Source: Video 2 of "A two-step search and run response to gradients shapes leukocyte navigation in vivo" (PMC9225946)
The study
The authors use laser or mechanical wounds in live zebrafish larvae, and laser wounds in mouse skin, to create sudden natural attractant gradients, and compare how neutrophils move before and after.

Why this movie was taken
It is the mouse counterpart of the zebrafish laser-wound assay. Neutrophils isolated from the bone marrow of C57Bl6 mice were labelled with the dye CellTracker Red CMTPX and injected into the ear dermis of an anaesthetised C57Bl6-Albino mouse a few hours before imaging. Left panel: second harmonic generation signal (gray), used to show the connective tissue of the skin, with the labelled neutrophils in red. Right panel: neutrophil channel only. Frames are projections of two-photon 3D stacks taken every 30 s; the printed clock runs from 8.0 to 69.5 min. A small laser wound is made in the dermis at 25 min; its position is not labelled in the frames supplied. Scale bar 50 µm.

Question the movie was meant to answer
How do neutrophils in mouse skin move before and after a small laser wound, and does their movement change?

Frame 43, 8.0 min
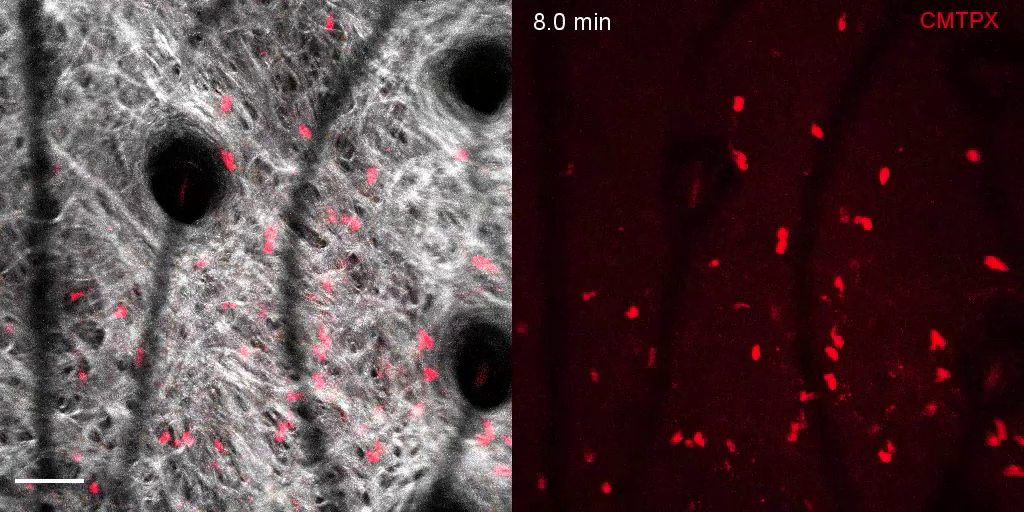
Neutrophils that were transferred into the mouse ear dermis are sitting scattered through a dense collagen matrix, 17 minutes before the wound, with no common focus. Second harmonic signal from fibrillar collagen shows the mesh they must crawl through. The round, collagen-free gaps are probably hair follicles, and the dark bands are either vessels or the shadows of overlying hairs.

Neutrophils move by actin-driven protrusion at the front and myosin contraction at the rear, squeezing through pores in the matrix with little need for strong adhesion. In other work, damaged cells release cues that G-protein-coupled receptors on neutrophils detect, and responding neutrophils can relay the signal with LTB4. The laser wound will create such a source abruptly, so the cells' own earlier movement serves as the baseline for any change in speed or direction.

A few dozen CMTPX-labelled cells are visible, denser in the lower half, which may reflect where the injected cells were deposited. Some are compact, while others are elongated or bent, suggesting that part of the population is polarised, though their long axes share no obvious direction. Faint specks may be deeper cells or fragments. A single frame cannot show motility, and dye labels only transferred cells, so host neutrophils would go unseen.

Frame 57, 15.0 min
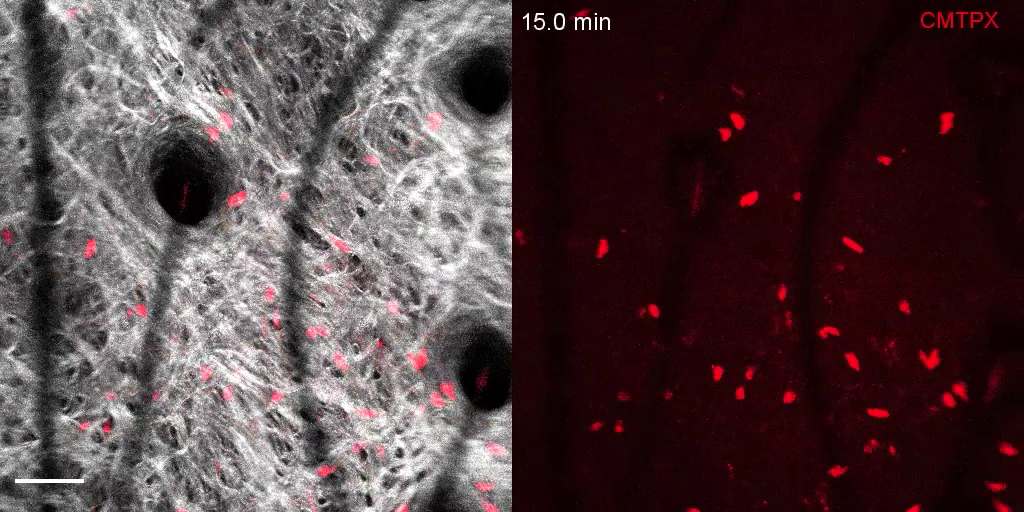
Ten minutes before the wound, the transferred neutrophils are already crawling, each on its own path, with no shared target. One cell near the hair follicle crawled up to its edge and then followed its rim, covering roughly 55 µm in 7 min (about 8 µm/min). Another approached the dark band beside the collagen, then turned back and left it, stretching into a rod. Such turns suggest internal polarity that persists for minutes and is redirected by local tissue geometry rather than by a stable attractant gradient. The fastest cell ran from the dark band toward the tissue above the left follicle, about 50 µm in 2.5 min (20 µm/min), so short fast bursts belong to the unwounded state.

Cells switch between compact, bent and rod-like shapes, as expected of amoeboid cells threading through pores; several lengthened together near the lower follicle around 14 min, then mostly shortened. The fibre network stays in place, so this is cell migration rather than tissue drift. Some cells appear or vanish, probably by changing depth. This baseline motility may reflect priming during isolation or injection, so a wound response must appear as altered speed or direction, not simply as movement starting.

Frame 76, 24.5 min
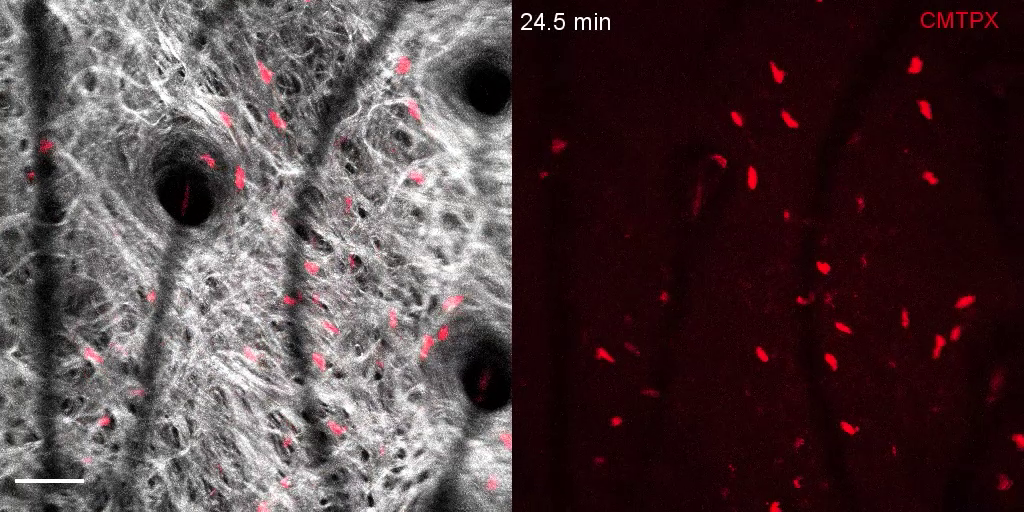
Right up to 30 s before the wound, the neutrophils keep wandering independently, alternating runs with pauses. One cell left of the follicle crawled about 65 µm in 5 min (roughly 13 µm/min overall, with a 2 min burst near 20 µm/min), then slowed sharply at the dark band. Another at the upper right covered nearly 50 µm in 5 min, then held almost still beside a similar band. A third, between them, moved the opposite way, so there is still no shared target.

Hair follicles appear to hold cells locally: several stayed near the two follicle rims for the whole interval. At one rim, a cell became two lobes joined by a thin neck before lying curved inside the collagen edge. It was probably squeezing through a tight gap, where the stiff nucleus usually limits passage. Adhesion or weak local cues could also explain the lingering.

Fewer cells now show in the lower dermis, while the upper dermis holds about as many as before, and the visible fibres also differ slightly, so a shift in imaged depth may contribute. This uneven baseline matters: local clustering alone will not prove a wound response.

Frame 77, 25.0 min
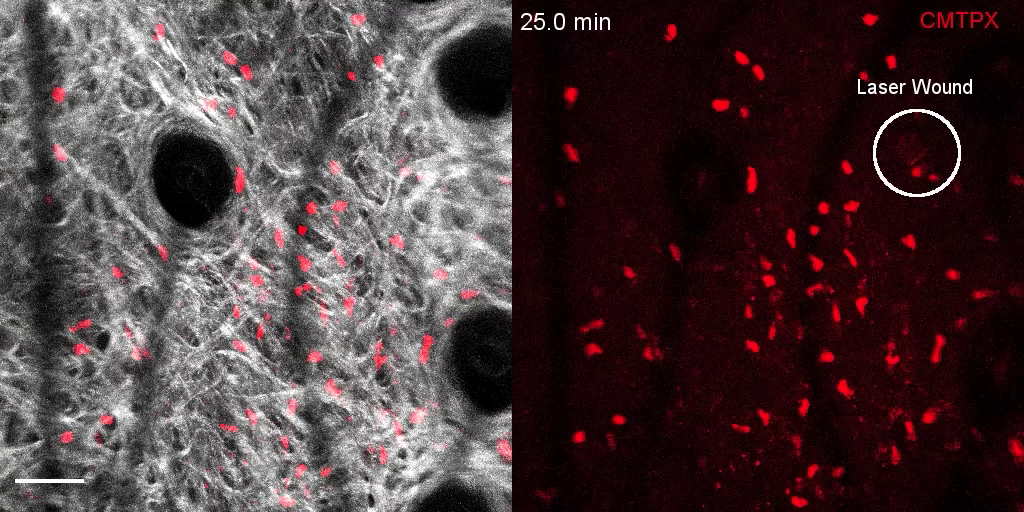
The laser has just injured a small patch of dermis, marked here between the central dark band and the upper right follicle, but nothing yet shows the neutrophils responding. Far more labelled cells appear than 30 s earlier, roughly twice as many and especially along the central dark band, yet this cannot be recruitment. Even at the fastest baseline bursts, about 20 µm/min, a cell would cover only 10 µm, and most of the crowd lies roughly 50–170 µm from the wound. The collagen weave and follicle openings changed at the same moment without a sideways shift, so the imaged depth probably moved during wounding, exposing a different layer. A cell beside each of two follicles looks nearly unmoved.

Inside the wound lie two small bright spots and a faint glow, perhaps damaged cells or wound autofluorescence; the collagen shows no obvious hole. Ruptured cells are probably releasing attractants, but these must still spread and be sensed. This frame therefore becomes the reference for cell positions after wounding.

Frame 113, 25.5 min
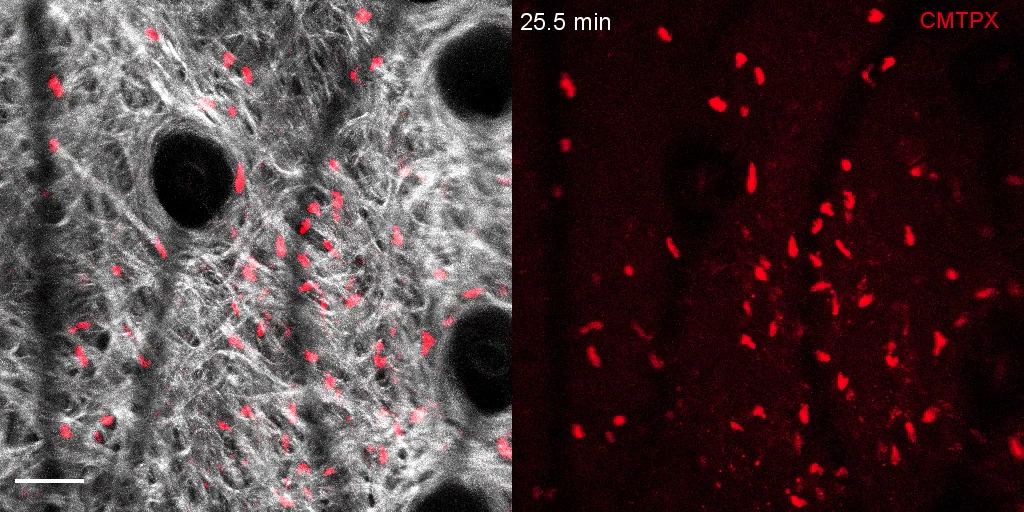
Thirty seconds after the injury, the neutrophils show no clear recruitment and mostly change shape near where they were. The cell just below the wound has gone from compact to elongated, its long axis pointing roughly at the damage, and it has advanced about 5 µm. A cell below and to the left of the wound has also reshaped upright. This could be early polarisation, in which receptor signalling focuses actin assembly on the side facing the attractant. But steps this small fall within baseline crawling, and cells at the far left also shifted several micrometres in different directions without heading for the wound.

The follicles and most of the collagen weave now match the previous frame, and the crowd along the central band remains, which supports a depth change rather than recruitment. In the wound, both the faint glow and the larger bright spot persist, so the glow is not a flash from the laser pulse; damaged cells, debris or altered tissue autofluorescence would all stay put like this. Sustained approach over the next minutes is the real test.

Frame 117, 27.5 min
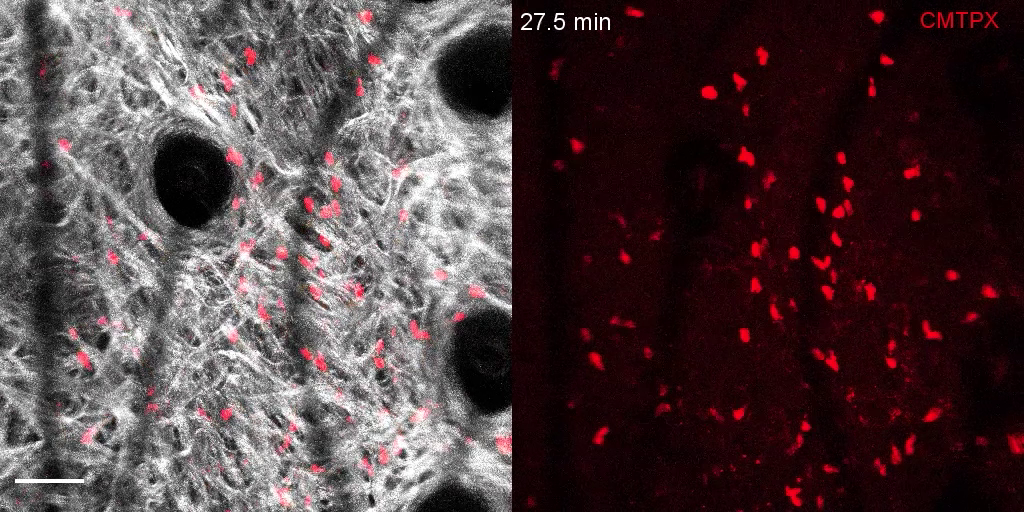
Two and a half minutes after injury, the first neutrophils are heading for the wound, though most of the population is not yet recruited. A cell just below it crawled about 17 µm almost straight toward it in 2 min, and one above it, near the dark band, came about 12 µm closer. The larger spot inside the wound has also grown and reshaped, so it is probably a living neutrophil, or has been joined by one. At 5–9 µm/min these approaches are no faster than baseline.

Beside the central dark band, several neutrophils share an upward heading, crawling about 14–21 µm while the follicles held still, so this is migration rather than tissue drift. Their paths mostly lie 45–65° off the direction of the wound. An early attractant gradient could be biasing where actin protrusion forms, but fibres or pores aligned along the band could guide cells similarly.

The bias is not universal: one band cell rounded up almost in place, two cells above the left follicle passed each other in opposite directions, and another left toward the tissue edge at about 13 µm/min. Neutrophils touch near the band, but no stable cluster is evident.

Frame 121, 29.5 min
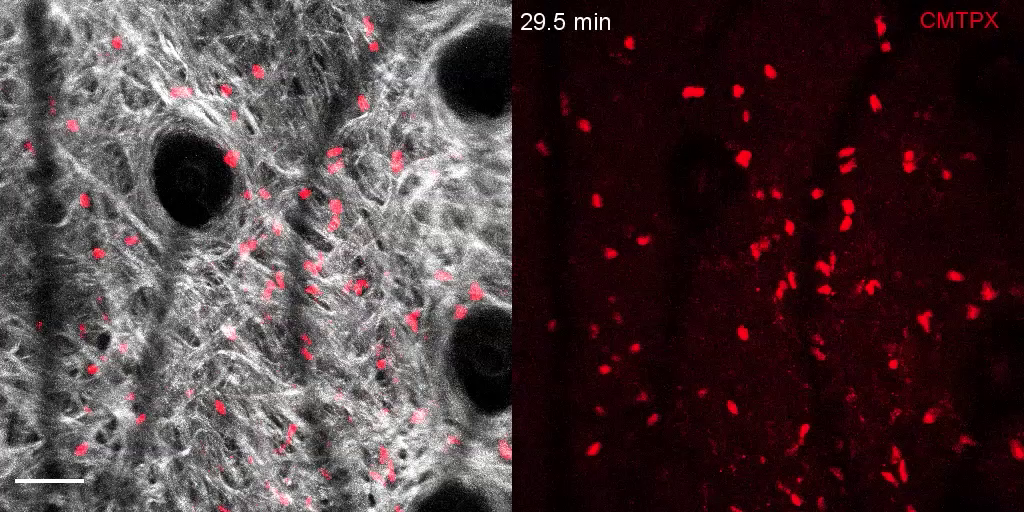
The neutrophils nearest the wound are now turning toward it, while those farther away still move in varied directions. Cells within about 100 µm have drifted inward by roughly 2–3 µm/min on average since wounding, against none before it. The cell above came another 8 µm closer, two cells now touch inside the wound, and a third has appeared just beside them. This fits a local attractant biasing which side of each cell builds actin protrusion.

The change is in direction, not pace: typical speed near the wound is only about 5 µm/min, no faster than baseline, and one cell to the lower right has not moved at all. Farther out, several cells between the left follicle and the central dark band crawled up about 15–25 µm while one at the follicle's flank and another higher up moved down about 12 µm. These opposing paths do not lead to the wound, so fibres, pores or contacts between cells probably guide them.

Two cells near the band crawled up to stationary neighbours, forming pairs. LTB4 relay could draw them together, but in zebrafish wounds LTB4 synthesis switches on mainly in neutrophils clustered at the wound core rather than in single migrating cells [PMC7372224], so chance contact is as likely.

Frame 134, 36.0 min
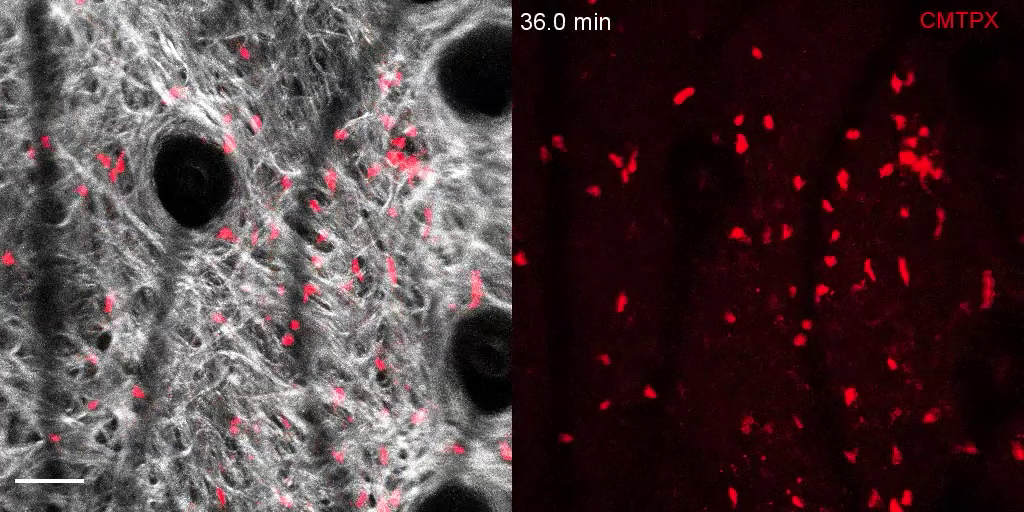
Neutrophils have now converged into a compact cluster at the wound, centred within about 5 µm of the marked site, the first clear recruitment, about 7–11 min after wounding. A couple of cells there at 29.5 min became about five by 32.5 min, a touching group by 34 min and perhaps eight to ten now. Cells arrived from the band and from above, and others are approaching from below.

Direction changed first, and pace is now rising: typical speed within about 100 µm went from about 5 to 6–7 µm/min, still inside the baseline range. One band cell covered about 50 µm toward the cluster at roughly 8 µm/min. A cell to the lower right stayed still until about 30 min, then crawled some 35 µm almost straight in. That delayed, distance-dependent turning fits an attractant spreading outward, with receptors steering actin protrusion. Clustered neutrophils may amplify the cue through LTB4 relay, though wound signals alone could suffice.

Collagen signal at the wound, unchanged until 29.5 min, has dropped by about a fifth within 15 µm and is darkest in the gaps between clustered cells. The fibres may be being pushed aside or digested, although packed cells could also shade them. Cells beyond the left follicle still show no shared heading.

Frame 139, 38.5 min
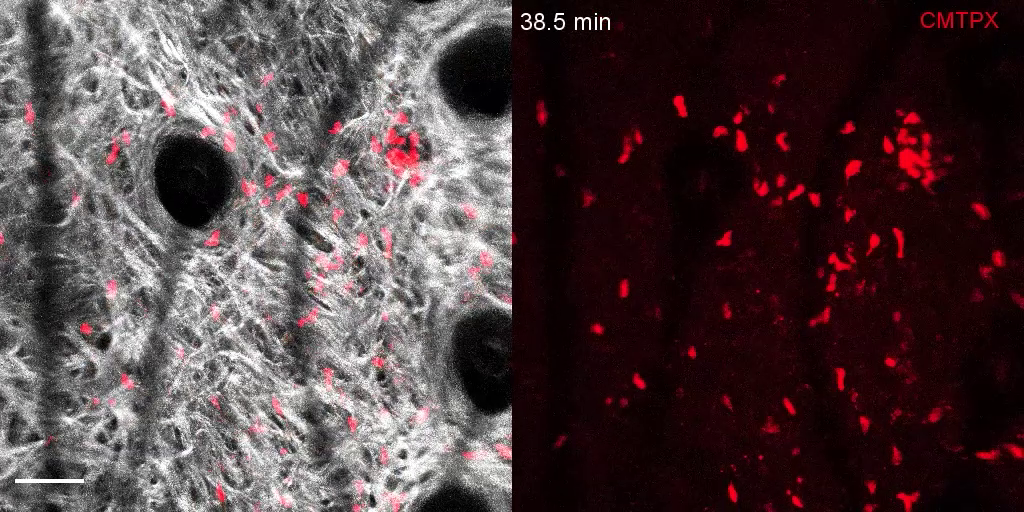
Neutrophils are now reaching the wound cluster from all sides, which makes chemotaxis toward it much more likely than simple guidance by fibres along the band. Over 2.5 min, one cell from above and one from the band side each crawled about 27 µm to the cluster's edge. A cell from below shortened as it joined, and another entering from the right side, between the follicles, closed in by about 30 µm in 2 min. Typical speed within about 100 µm is now near 9 µm/min, roughly twice the pace of the first minutes after wounding, while distant cells have not sped up. Yet this only matches the busiest wandering before the wound, and single runs of 10–18 µm/min stay below its 20 µm/min bursts.

The cluster has filled in and grown to about 55 by 45 µm while staying in place, probably because arriving cells stop and hold there. Along the band, several cells advanced in file, and one caught a leader that had paused. A shared path or LTB4 relay could explain this.

Some cells beside the left follicle, about 90–130 µm away, have also shifted toward the band, while those beyond it still wander, so the response may be widening but remains local.

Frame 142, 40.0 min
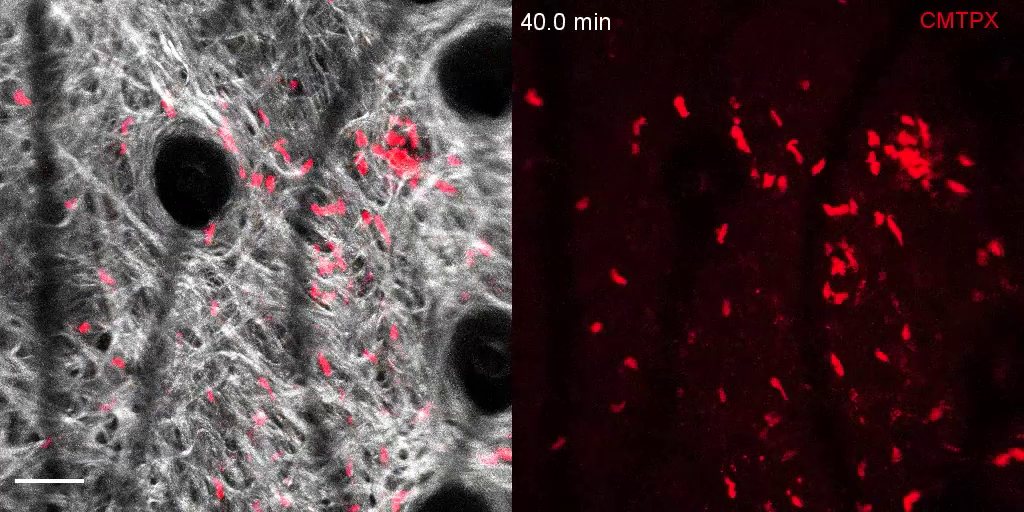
Neutrophils from the left follicle side of the central dark band are now being drawn toward the cluster, so the recruitment zone is widening to about 110 µm. One cell there crawled about 20 µm in 1.5 min, reaching the band, while a neighbour moved through it and met another cell. A third, above the follicle's right side and about 110 µm from the wound, closed in at about 12 µm/min. The band is therefore passable, and its fibres alone do not set these paths.

Two cells from the band side reached the cluster's edge at roughly 10–14 µm/min, and one from the right closed in at about 15 µm/min. These are fast, sustained and aimed, but no faster than the short bursts seen before the wound. The wound therefore seems to raise the share of cells that are running inward rather than their top speed, as expected if receptor signalling both orients and sustains actin-driven protrusion.

Lower along the band, several neutrophils gathered into a loose second group instead of advancing, and a trailing cell caught up with it. LTB4 relay could hold them there, but tight pores are equally plausible. Beyond the left follicle, one cell still moves away from the wound.

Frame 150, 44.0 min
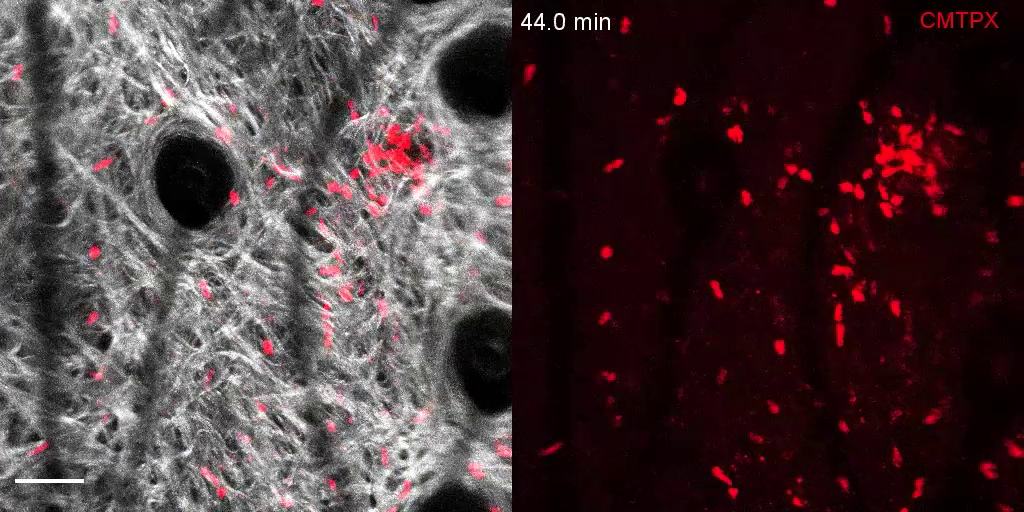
Neutrophils keep feeding the wound cluster from several sides, and it now spreads farther along its lower flank. One cell from the right closed in by about 44 µm in 3.5 min (roughly 12 µm/min). A neutrophil from the left follicle side probably crossed the band at a similar rate. Another crossed higher up and passed above the cluster before bending back to its edge, covering about 60 µm in 4 min. Such a detour suggests that persistent polarity and tissue geometry temper steering by the attractant. As cells pack in, the collagen signal at the wound's core has fallen to about half its level just after injury, while the surrounding mesh is unchanged, so the cluster is probably opening or shading the matrix it occupies.

The response is uneven: the loose second group opened into a slow file, and one member backed about 14 µm away from the wound to meet a trailing cell. This weakens the idea of a stable LTB4-driven cluster there; tight pores or brief contact cues fit better. One cell on the right also left, while those beyond the left follicle still share no heading. Cells at the cluster's lower edge have slowed, perhaps near the cue's peak or behind crowded neighbours.

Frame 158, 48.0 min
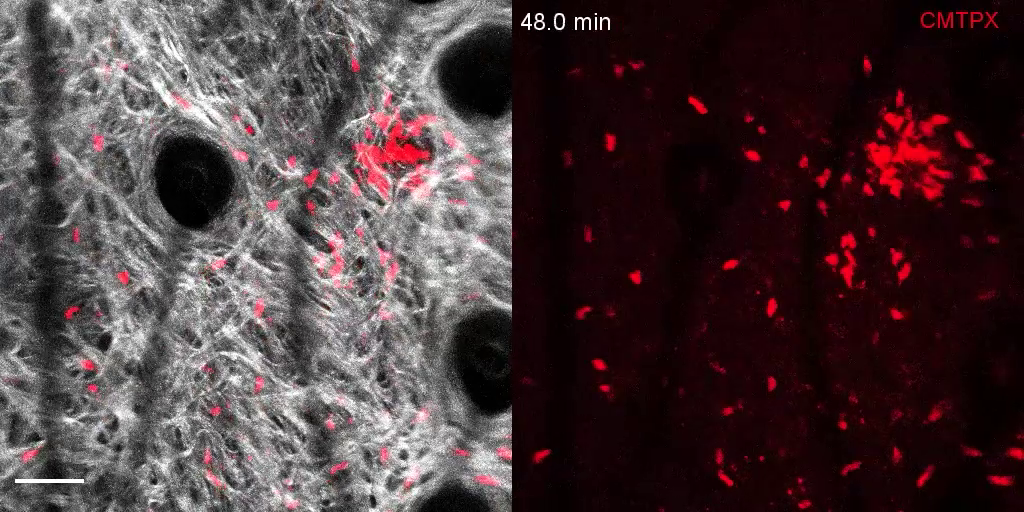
Neutrophils are still being recruited to the wound from all sides, and those on its right and lower flanks now look polarised toward the centre. Many cells there have lengthened with their long axes pointing inward, giving that side of the cluster a radial outline, as expected if receptors keep actin protrusion aimed at a central source; the other side is too crowded to show any order. Two cells from above each covered about 50 µm in 4 min (12–13 µm/min), one joining the cluster. A small group from the right spread apart and closed in by roughly 30–40 µm in 2–2.5 min, fast but within the range of baseline bursts.

Cells along the left follicle's upper and right rim now drift toward the wound, two of them about 130 µm away, so the cue may be reaching farther. Neutrophils beyond that follicle still share no heading.

The file beside the band has regrouped: its leaders advanced little while trailing cells caught up at about 10 µm/min. This recurrence revives local LTB4 attraction as a possibility, but a bottleneck in the matrix would also stall leaders.

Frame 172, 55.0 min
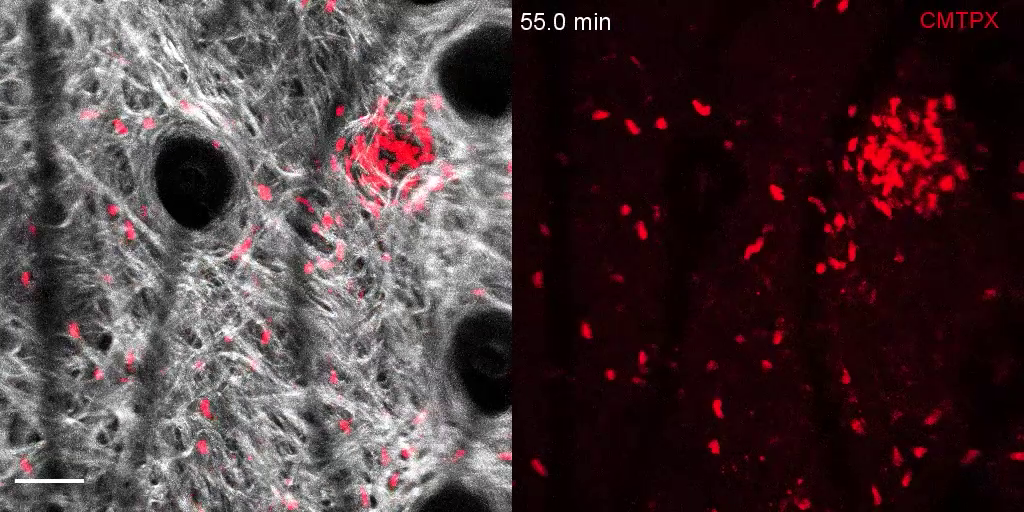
Neutrophils now fill a rounder wound cluster about 90 µm across, and the radial look of its flanks has gone. Many inner cells look compact and point in mixed directions. Arrest near the source probably explains this: cells there meet a shallow or saturating gradient, crowd together and lose a common direction. In other work, GRK2 desensitises the receptors for LTB4 and CXCL2 and so stops swarming neutrophils in mouse tissue [PMC9038224].

The collagen signal inside has fallen to well under half its level at wounding, with fibres curving around the cluster. It was intact just after the laser and faded only as cells packed in, so direct laser damage is an unlikely cause. Displaced or digested fibres fit better, as swarms elsewhere displace collagen [PMC11493610], though packed cells could also shade it.

Recruitment continues from below: one cell climbed about 45 µm in 4.5 min (10 µm/min) to the edge. The right flank has largely emptied, probably because nearby cells have joined. The file beside the band persists while cells leave and others appear, favouring a bottleneck over a fixed cluster. Left of the band, one neutrophil held nearly still while another crept across at about 5 µm/min. A cell above the left follicle also stayed put and others gathered near it, so any pull at that distance is now weak.

